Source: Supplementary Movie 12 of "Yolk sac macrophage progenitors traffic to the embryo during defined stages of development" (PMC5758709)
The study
The authors use genetic labelling and intravital microscopy in mouse embryos to ask whether, when and by what route macrophages and their progenitors move from the yolk sac, the membrane around the embryo, into embryonic tissues.

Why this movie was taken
It is one of a set that looks at yolk sacs of Csf1rCre:Rosa26eYFP embryos at different ages; this one is at E12.5. Cells that express, or descend from cells that expressed, the receptor CSF1R carry YFP (shown green). Besides macrophages, other blood cells can be labelled. The authors note that the yolk sac is autofluorescent, and that vessel borders were identified by spontaneous contrast in the green channel. Single panel, intravital epifluorescence, embryo kept in PBS at 37 °C. The printed clock runs from 0 to 98 s. Scale bar 100 µm.

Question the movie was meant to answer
At this age, are labelled cells seen inside yolk sac vessels, and if so how many are there and how do they behave compared with labelled cells in the surrounding tissue?

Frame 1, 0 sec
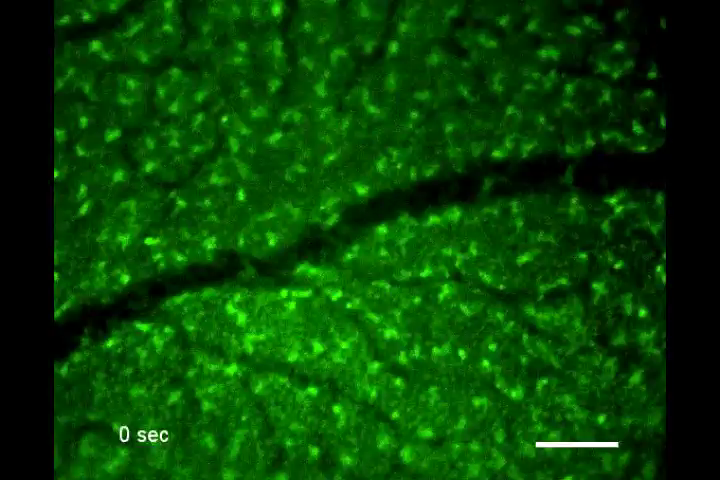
The yolk sac of this E12.5 embryo holds a dense population of Csf1r-lineage cells in the tissue around a blood vessel, and the vessel's lumen looks nearly empty of them. From other work, erythro-myeloid progenitors arise in the yolk sac and give rise to macrophages. Some of these settle locally, while others can enter the vitelline circulation and be carried to the embryo. By E12.5 the fetal liver has become a major blood-forming site, so traffic from the yolk sac may be waning.

YFP marks a cell's history of Csf1r expression, so the many bright cells, some compact and some irregular or elongated, are probably mostly resident macrophages, but other blood cells can carry it too. The diffuse glow between them includes autofluorescence. The large vessel, roughly 40 µm wide, and thinner branches stand out as dark channels, probably because haemoglobin-rich blood absorbs light and most red cells lack YFP.

A few dim labelled profiles overlap the large vessel, two of them reaching into or across it. They could be inside the lumen, attached to the wall, or lying above or below it, since epifluorescence does not separate depths. Motion is the test: carried cells should shift or vanish between frames, whereas adherent or tissue cells should stay put.

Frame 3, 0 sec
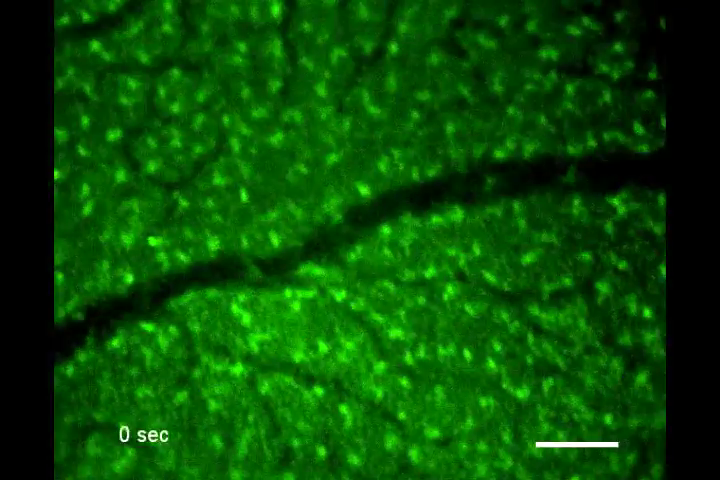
The labelled cells hold their places in the yolk sac tissue, and none can be seen travelling along the large vessel while the clock still reads 0 s. The bright cells beside the vessel keep the same neighbours and spacing. Cells below the vessel slide together by about 5–9 µm while those above it move about 2 µm or less, so the membrane shears slightly, perhaps with the embryo's pulse or drift, and the cells did not migrate.

The two dim profiles across the vessel stay at the same points along it. This argues against cells carried freely in flowing blood, and fits cells or tissue strands attached to the wall or lying above or below the lumen. So short an interval cannot exclude slow rolling or stalled flow. Since unlabelled red cells are not resolved, blood flow itself is not shown here, and a fast labelled cell could also pass between frames.

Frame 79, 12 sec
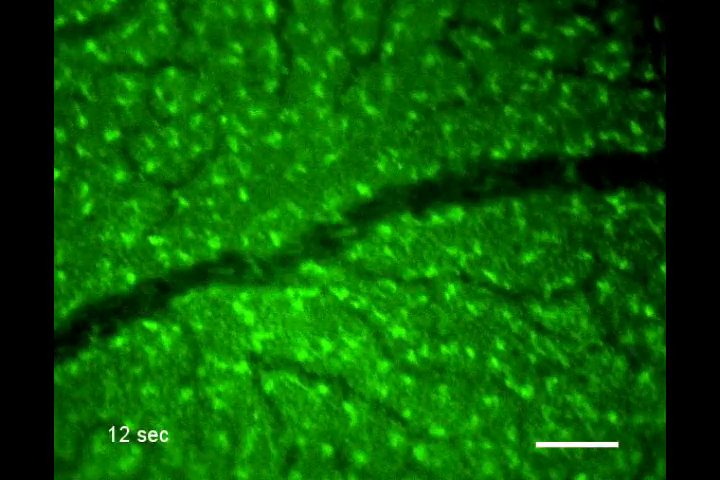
Labelled cells are already being carried through the large vessel, from the side of the far-right profile toward the left-hand strand, while the Csf1r-lineage cells in the tissue stay settled. A small spot near the left-hand strand moves about 150 µm farther left in under a second at about 5 s. Between 7 and 9 s another compact or streaked spot crosses much of the lumen, and several follow from 11 s. The faint streaks lying along the vessel at 12 s are two of these cells, smeared by their own movement during the exposure. Speeds of roughly 0.2 mm/s fit transport by blood and rule out crawling. Autofluorescent blood elements could still account for some of the dimmer spots.

Over the same 12 s, the cells beside the vessel keep their neighbours, as expected of resident macrophages, which crawl too slowly to move noticeably in this time. The two dim profiles across the vessel persist, strengthening the case that they are attached or lie outside the lumen. The tissue as a whole brightens by about 40% within the first 8 s, too quickly and evenly for new YFP, so this is probably illumination or focus.

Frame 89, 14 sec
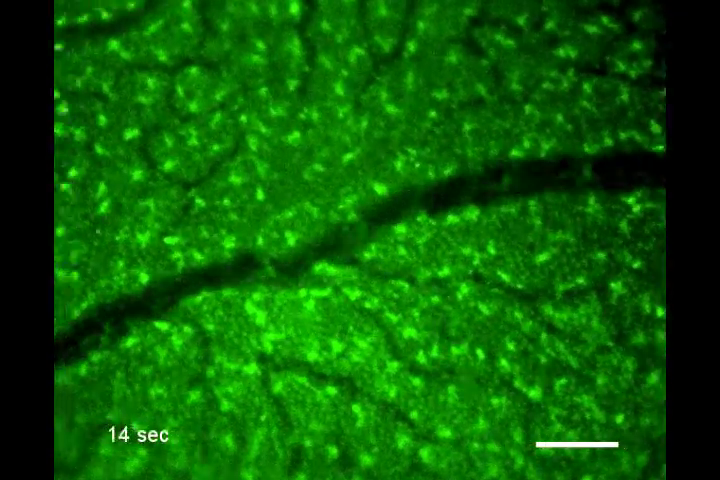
Blood flow sweeps the two streaked cells out of the large vessel. After 12 s both reappear as compact spots farther left in each successive image, one on each side of the left-hand strand and then both beyond it, moving about 70–110 µm per 0.4 s. By 14 s they have gone and no equally bright cell has replaced them. Successive positions in one direction along the axis show labelled cells in flow, since neither crawling nor a passing change in focus would do this.

The dim profiles crossing the vessel remain, so they are probably attached to the wall or outside the lumen.

The surrounding labelled cells keep their neighbours and outlines while the membrane slides, returns and slides again, by about 25 µm above the vessel and about 9 µm below it. The travelling cells advance steadily through these jolts, so the two movements are independent. The sheet's movement is mechanical, perhaps driven by the embryo, and no sign of macrophage migration.

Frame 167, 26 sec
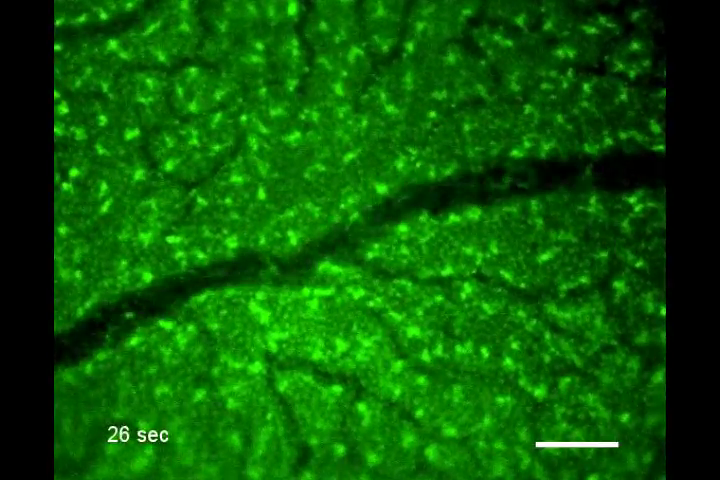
Labelled cells keep passing through the large vessel, all in the same leftward direction, while the Csf1r-lineage cells in the tissue stay put. One or more bright spots lie in the lumen in most images. The short streak in the right-hand part at 20 s belongs to a cell that can be followed past the left-hand strand and on toward the vessel's left end by 22 s, about 460 µm in 2.4 s. The compact spot in the left part of the lumen at 26 s is another cell, seen about 140 µm upstream 0.8 s earlier. Both travel at close to 0.2 mm/s, as expected of cells carried in blood. They could be progenitors, monocytes or labelled red-cell precursors, since YFP marks only a history of Csf1r expression.

The two dim profiles across the vessel persist at the same sites for all 12 s, again fitting attached or extraluminal cells. The tissue cells keep their neighbours, as expected of resident macrophages. Thin branches below the vessel look darker, perhaps from more red cells or from a focus shift.

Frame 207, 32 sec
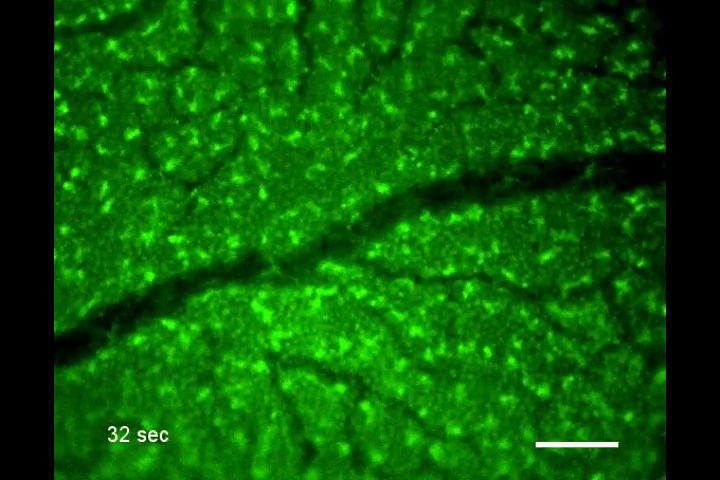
The large vessel carries fewer Csf1r-lineage cells over these 6 s. The compact spot in the left part of the lumen at 26 s is carried on leftward, about 85 µm in 0.8 s, and out of the visible vessel. After that only dim or single sightings follow, and no comparably distinct spot is present at 32 s. The movement fits a cell swept along by blood, and the lull shows that labelled cells arrive irregularly.

The lumen's darkness is patchy and shifts from second to second, which probably reflects changing red-cell density as blood moves through, although focus changes could contribute.

The left-hand profile across the vessel keeps its site but alternates between a broad patch and a thin strand. Passing blood or a passing cell could be partly hiding or thickening it, or focus could be varying, so this is not evidence of crawling. The surrounding cells keep their neighbours and outlines, so a settled tissue population contrasts with labelled cells that pass within seconds.

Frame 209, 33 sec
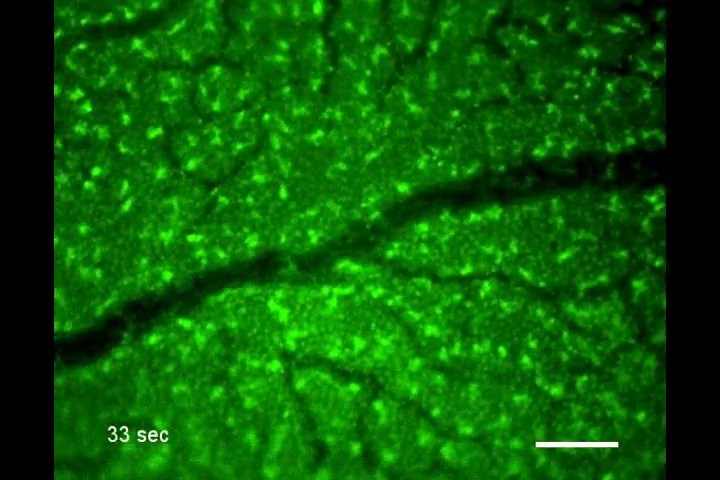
The yolk sac membrane slides in a fraction of a second, and the Csf1r-lineage cells ride along without migrating. Labelled cells all shift in the same direction, but by about 30 µm well above the large vessel, 26 µm just above it, 15–20 µm below it and 14 µm in the lowest tissue, with neighbours preserved. The sheet is therefore shearing as it slides. Crawling macrophages typically cover only micrometres per minute, so a passive push is the better explanation, perhaps from the embryo moving or its heartbeat; one step cannot tell these apart.

The shift also tests the two dim profiles across the vessel: both move with the wall and keep their sites along it, again fitting attached or extraluminal material and not cells carried by blood. No distinct labelled cell appears in the lumen, only faint specks. Its patchy darkness changes slightly, perhaps as red cells pass, but this is too weak to show flow.

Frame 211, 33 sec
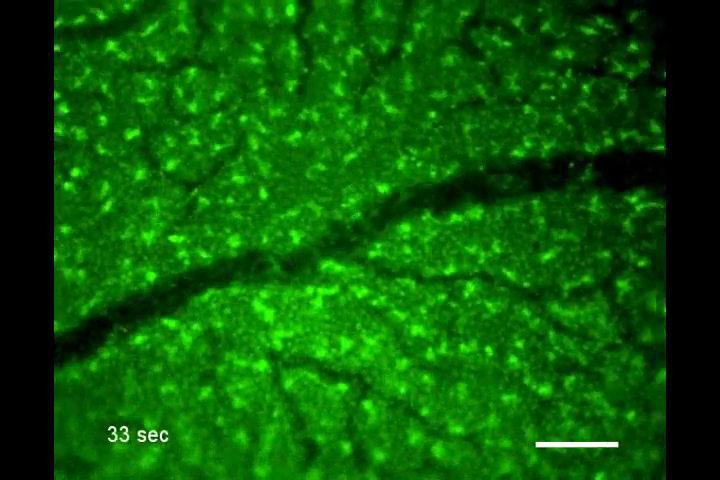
The yolk sac membrane springs back: the slide is reversed within a fraction of a second, and the Csf1r-lineage cells return to within a few micrometres of their places at 32 s. Labelled cells well above the large vessel move back about 31 µm, those just above it about 26 µm, and those below it about 12–19 µm. The same graded shear is undone with neighbours kept, so this is an elastic out-and-back movement of a thin membrane, pushed perhaps by the embryo or its heartbeat. Crawling macrophages would not all move together at such speed, nor return together.

The thin strand across the middle of the vessel moves with the adjoining wall, again fitting attached or extraluminal material. Beside it, the dark patches in the lumen rearrange relative to the strand, which suggests that red cells are shifting, although focus could contribute. A small spot appears in the right part of the lumen, perhaps a labelled cell, but one sighting cannot show whether it is carried.

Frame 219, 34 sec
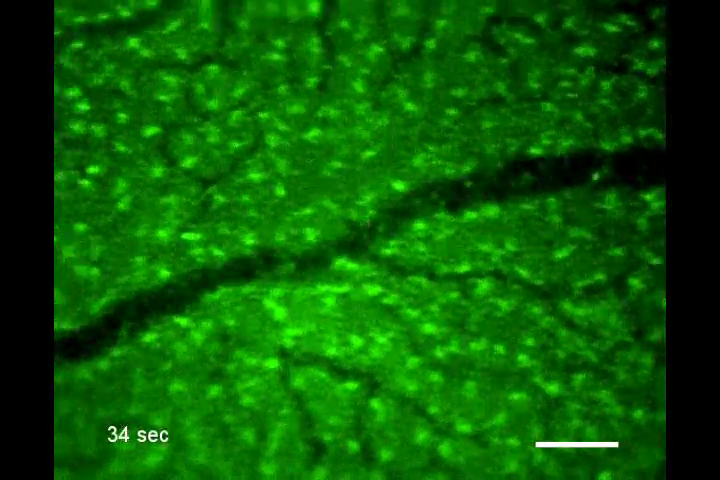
The yolk sac holds nearly still for most of this second, then jolts again in the direction of the first slide, smearing the Csf1r-lineage cells along the direction of travel. Cells above the large vessel move about 20–26 µm and those below it about 7–14 µm, all keeping their neighbours, so the same gentle shear recurs without migration. Slide, recoil, pause and slide weaken the idea of a smooth pulse with every heartbeat. An embryo twitch, or maternal breathing if the embryo is still attached, is perhaps more likely.

During the quiet phase, dark patches beside the strand across the vessel rearrange while the wall barely moves. This better supports red cells shifting in the lumen, since membrane sliding cannot explain it, though focus still could. The strand keeps its site.

Toward the right, a small bright spot inside the lumen at 34 s advances about 50 µm leftward along the wall in 0.4 s, against the direction in which the sheet is sliding. It is therefore probably a labelled cell carried by blood.

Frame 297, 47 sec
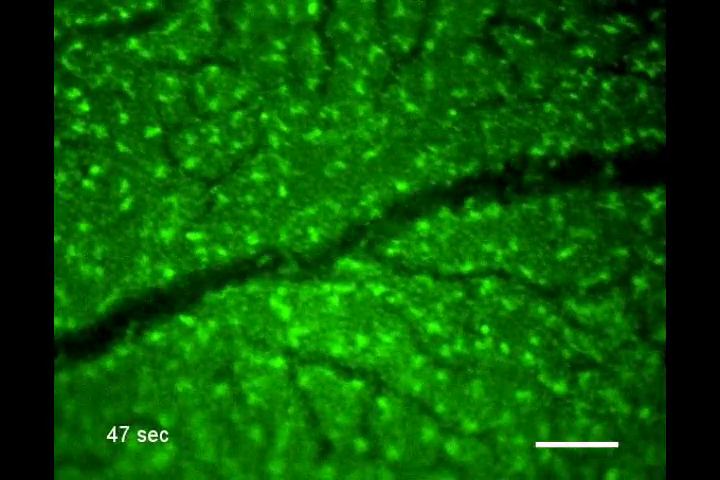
Labelled cells stream leftward through the large vessel during these 13 s, while the Csf1r-lineage cells in the tissue stay settled. One or more bright spots lie in the lumen in most images. The spot near the lower wall at 34 s is carried off, and others follow it at about 36–40 s. A compact spot in the right-hand part at 45 s can be followed for about 400 µm in 2.4 s, and at 47 s it is the looped shape beside the left-hand strand. The strand itself has kept its site; a passing cell only made it look looped.

Among the small branches below the vessel, a compact bright cell comes into view beside a resident neighbour at about 43–44 s and moves about 20 µm between 45 and 47 s. That is far too fast for crawling, so it is probably a labelled cell creeping through a narrow capillary.

The membrane smears the tissue cells along a different axis at 40 s than at 34 s, yet by 47 s they lie within about 3 µm of their earlier places above the vessel and 5–10 µm below it, with the same neighbours. When the membrane is steadier, many cells show irregular, branched outlines, as expected of resident macrophages.

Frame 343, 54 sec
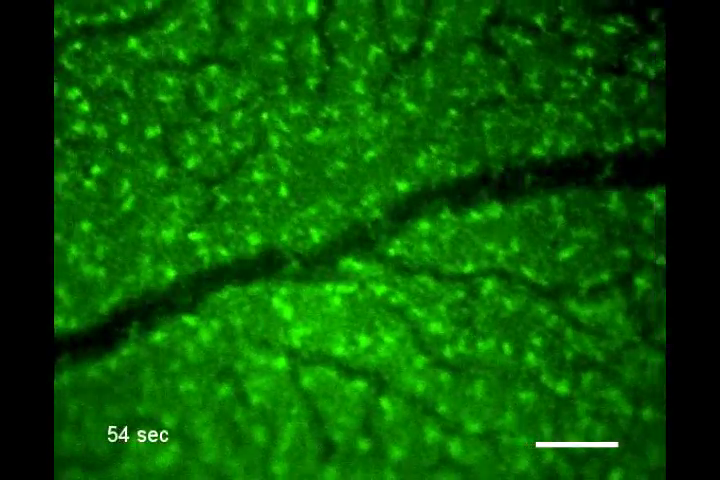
The looped shape beside the left-hand strand at 47 s is a separate labelled cell in flow: it leaves the strand and moves about 220 µm leftward in the next 1.2 s, while the strand stays put. The spot in the far right of the large vessel at 48 s follows the same course, about 330 µm in 2 s, and has passed most of the visible lumen by about 51 s. Both travel at close to 0.2 mm/s, as expected of cells carried by blood.

Among the small branches below the vessel, the compact bright cell that was moving at 47 s creeps on along a curved path for about another 20 µm, slowing to a few micrometres per second, then fades from about 52 s. This fits a cell squeezing slowly through a capillary and passing out of focus. Several branches look darker by then, perhaps because they hold more red cells.

The resident cells keep the same neighbours throughout. The membrane is steady until about 52 s, then slides out by about 22 µm above the vessel and 3–13 µm below, and back again, at 52.6–53.0 s and once more at 54.2–54.5 s. These are elastic movements of the sheet, without migration.

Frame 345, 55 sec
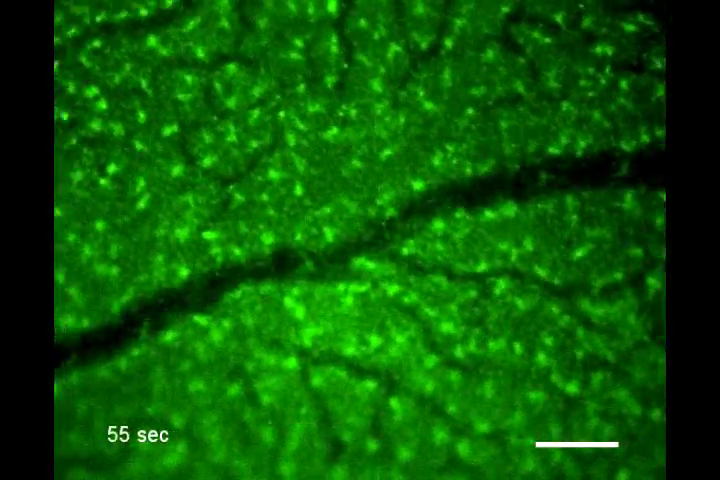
The yolk sac membrane slides out again within a fraction of a second, for the third time since about 52.6 s, and the Csf1r-lineage cells ride with it without migrating. Labelled cells well above the large vessel move about 20–23 µm, those just above its wall about 18 µm and those below it about 10–15 µm, all in the same direction with their neighbours kept. This graded shift means the sheet itself is shearing, since crawling macrophages move far more slowly. A cluster of slides and recoils after a long quiet spell again fits an intermittent push, perhaps an embryo twitch, better than a displacement of this size at every heartbeat.

The left-hand strand across the vessel moves about 15 µm, between the values on either side, as expected if it is anchored to the wall or lies outside the lumen. A faint spot in the far right of the lumen is slightly clearer at 55 s, but it could be wall-associated material carried by the sheet, so this step adds no convincing labelled traffic.

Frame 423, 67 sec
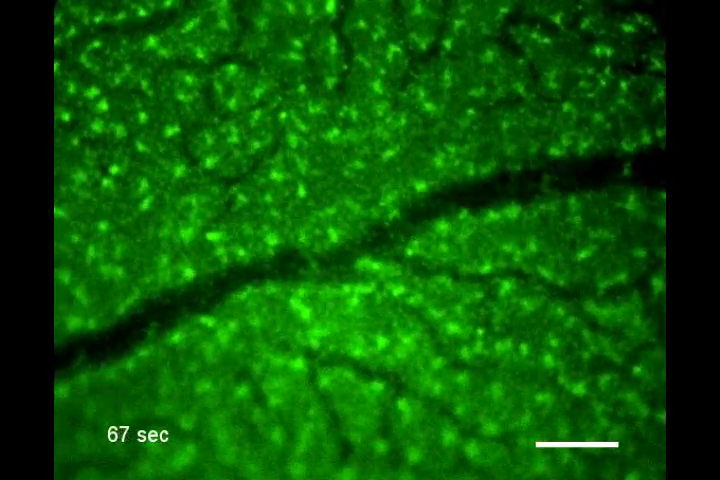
The large vessel still carries labelled cells leftward, mostly in the first half of these 12 s, while the Csf1r-lineage cells stay settled in the tissue. At 56 s a spot lies near the far-right profile, and it can probably be followed through most of the visible vessel to its left end by about 60 s, roughly 650 µm in 4 s. It briefly merges with the left-hand strand and separates again. After about 64 s few distinct spots appear.

Among the small branches below and to the right of the vessel, a labelled cell arrives at about 61 s, slips past a bright resident neighbour and slows to about 20 µm/s by 62 s. A labelled profile beside the next dark branch brightens by 67 s and may be the same cell, held up there. Cells therefore probably pass through capillaries more slowly than through the large vessel.

Tissue cells on both sides keep their neighbours. Those above the vessel end within about 3 µm of their places and those below it 7–10 µm farther along, reversing the earlier gradient, so the lower sheet creeps while the upper sheet is held.

The faint profile in the far right of the lumen, noted at 55 s, is still near its site at 67 s and looks more strand-like, which favours wall-attached or extraluminal material. The left-hand strand also keeps its place while varying in sharpness.

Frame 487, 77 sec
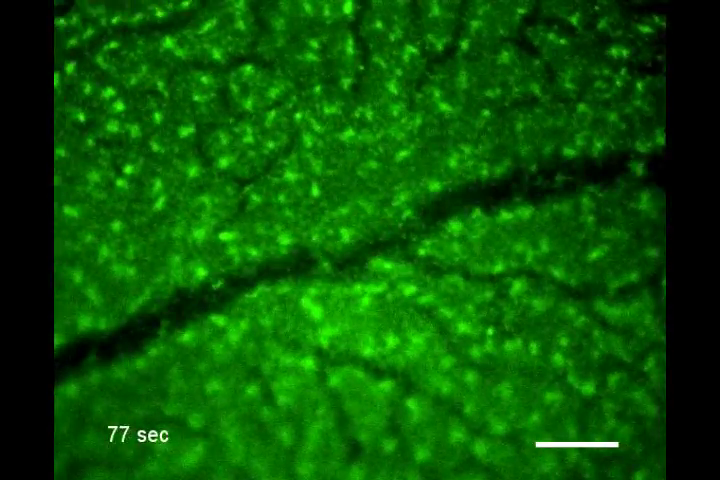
The yolk sac membrane shears again. The Csf1r-lineage cells stay near their places until 76 s, apart from brief smearing at 69 s, then slide together within a fraction of a second at 77 s. Cells well above the large vessel move about 19–21 µm, those just above its wall about 17 µm and those below it about 10–13 µm, with their neighbours kept. This repeats the 55 s pattern, so an intermittent push, perhaps an embryo twitch, remains likelier than migration.

The faint far-right profile moves about 15 µm with the sheet. Together with its persistence, this further supports wall-attached or extraluminal material. The left-hand strand does the same.

Labelled cells still pass leftward in the vessel at about 0.2 mm/s, though less often than in the first 60 s. One covers about 270 µm between 69 and 70 s, and more spots enter from the right at about 75 s. The clear small spot near the upper wall left of the strand at 77 s was probably about 70 µm upstream one image earlier, which fits a cell in flow. In the branches, the profile that brightened at 67 s stays in place until about 71 s and then fades, perhaps a cell lodged briefly in a capillary. The lumen looks more ragged by 76–77 s, perhaps because red cells have redistributed, though focus could contribute.

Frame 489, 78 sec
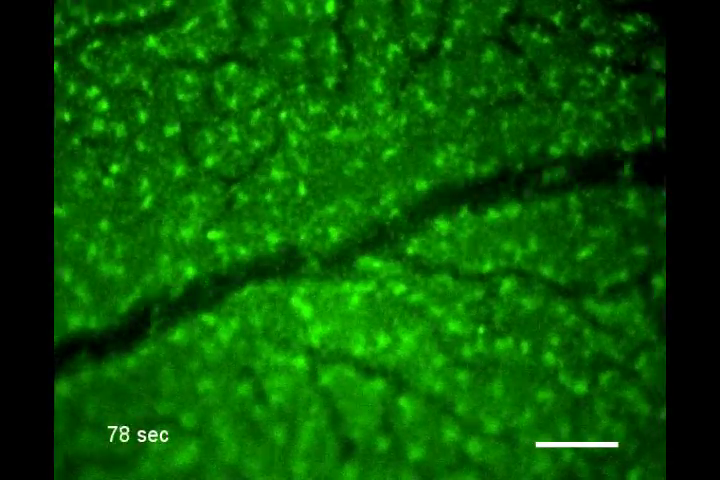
The small labelled spot near the vessel's upper wall at 77 s is probably a cell in flow: by 78 s no comparable spot remains there, even allowing for the sheet's movement, and a smeared patch lies farther left along the wall, where a carried cell should be, though it overlaps a fixed profile. The left-hand strand and the far-right profile both persist and move about 15 µm with the wall, as attached or extraluminal material should. A faint patch now lies in the right part of the lumen, too indistinct to call a cell.

The yolk sac membrane recoils within a fraction of a second, undoing the slide at 77 s. Csf1r-lineage cells well above the vessel move back about 20 µm, those just above its wall about 16–18 µm and those below it 8–13 µm, all in the same direction with neighbours kept. They end within about 4 µm of where they lay just before that slide, so the sheet was displaced elastically. The tissue cells remain settled.

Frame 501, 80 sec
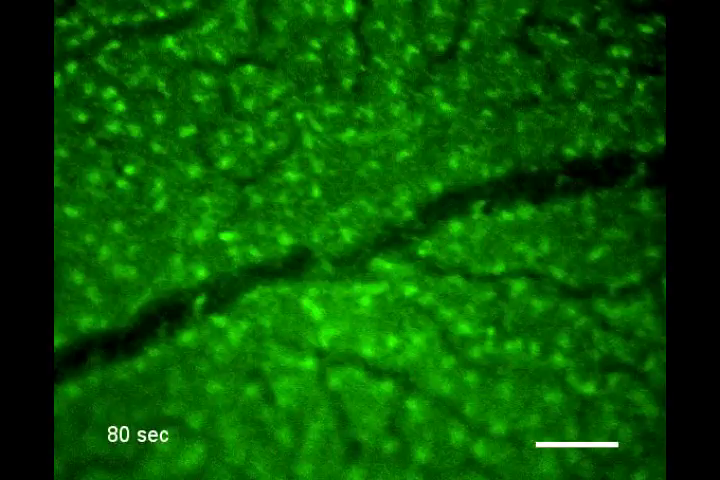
A single labelled cell crosses the large vessel and gives its clearest passage so far. At 78 s it lies well to the right of the left-hand strand; by 79 s it is the looped shape beside that strand, and at 80 s it is the bright, elongated spot near the lower wall, well left of it. It covers about 350 µm in 1.6 s, a little over 0.2 mm/s, which only flowing blood can explain. A second cell follows along the right part of the lumen, about 150 µm in the last 0.8 s, and accounts for the patch that comes and goes there.

The left-hand strand stays in place as the cell goes by, again fitting attached or extraluminal material.

The tissue cells hold still through most of 79 s, then slide together in a fraction of a second, about 20 µm well above the vessel and 3–11 µm below, neighbours kept. This repeats the passive shear, with no migration.

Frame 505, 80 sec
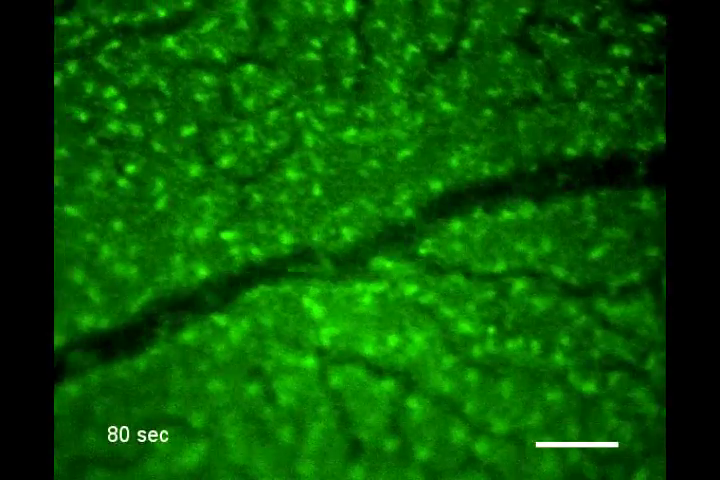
The two labelled cells are carried on leftward through the large vessel by flowing blood. The leading bright spot lies about 70 µm farther left 0.4 s later, and is then the pale patch at the vessel's far left. The second cell moves from the right part of the lumen to a compact spot just right of the left-hand strand, and then to a streak just left of it. They travel at about 190 and 275 µm/s. The same two cells can be traced in the preceding images, so these matches are secure even though the last streak is weak.

The yolk sac membrane cannot explain this. Csf1r-lineage cells slide back and then forward again by about 21 µm well above the vessel, 17–18 µm just above it and 6–12 µm below it, and end where they began, with neighbours kept, while the two cells advance steadily. The tissue population stays settled as labelled blood-borne cells pass through.

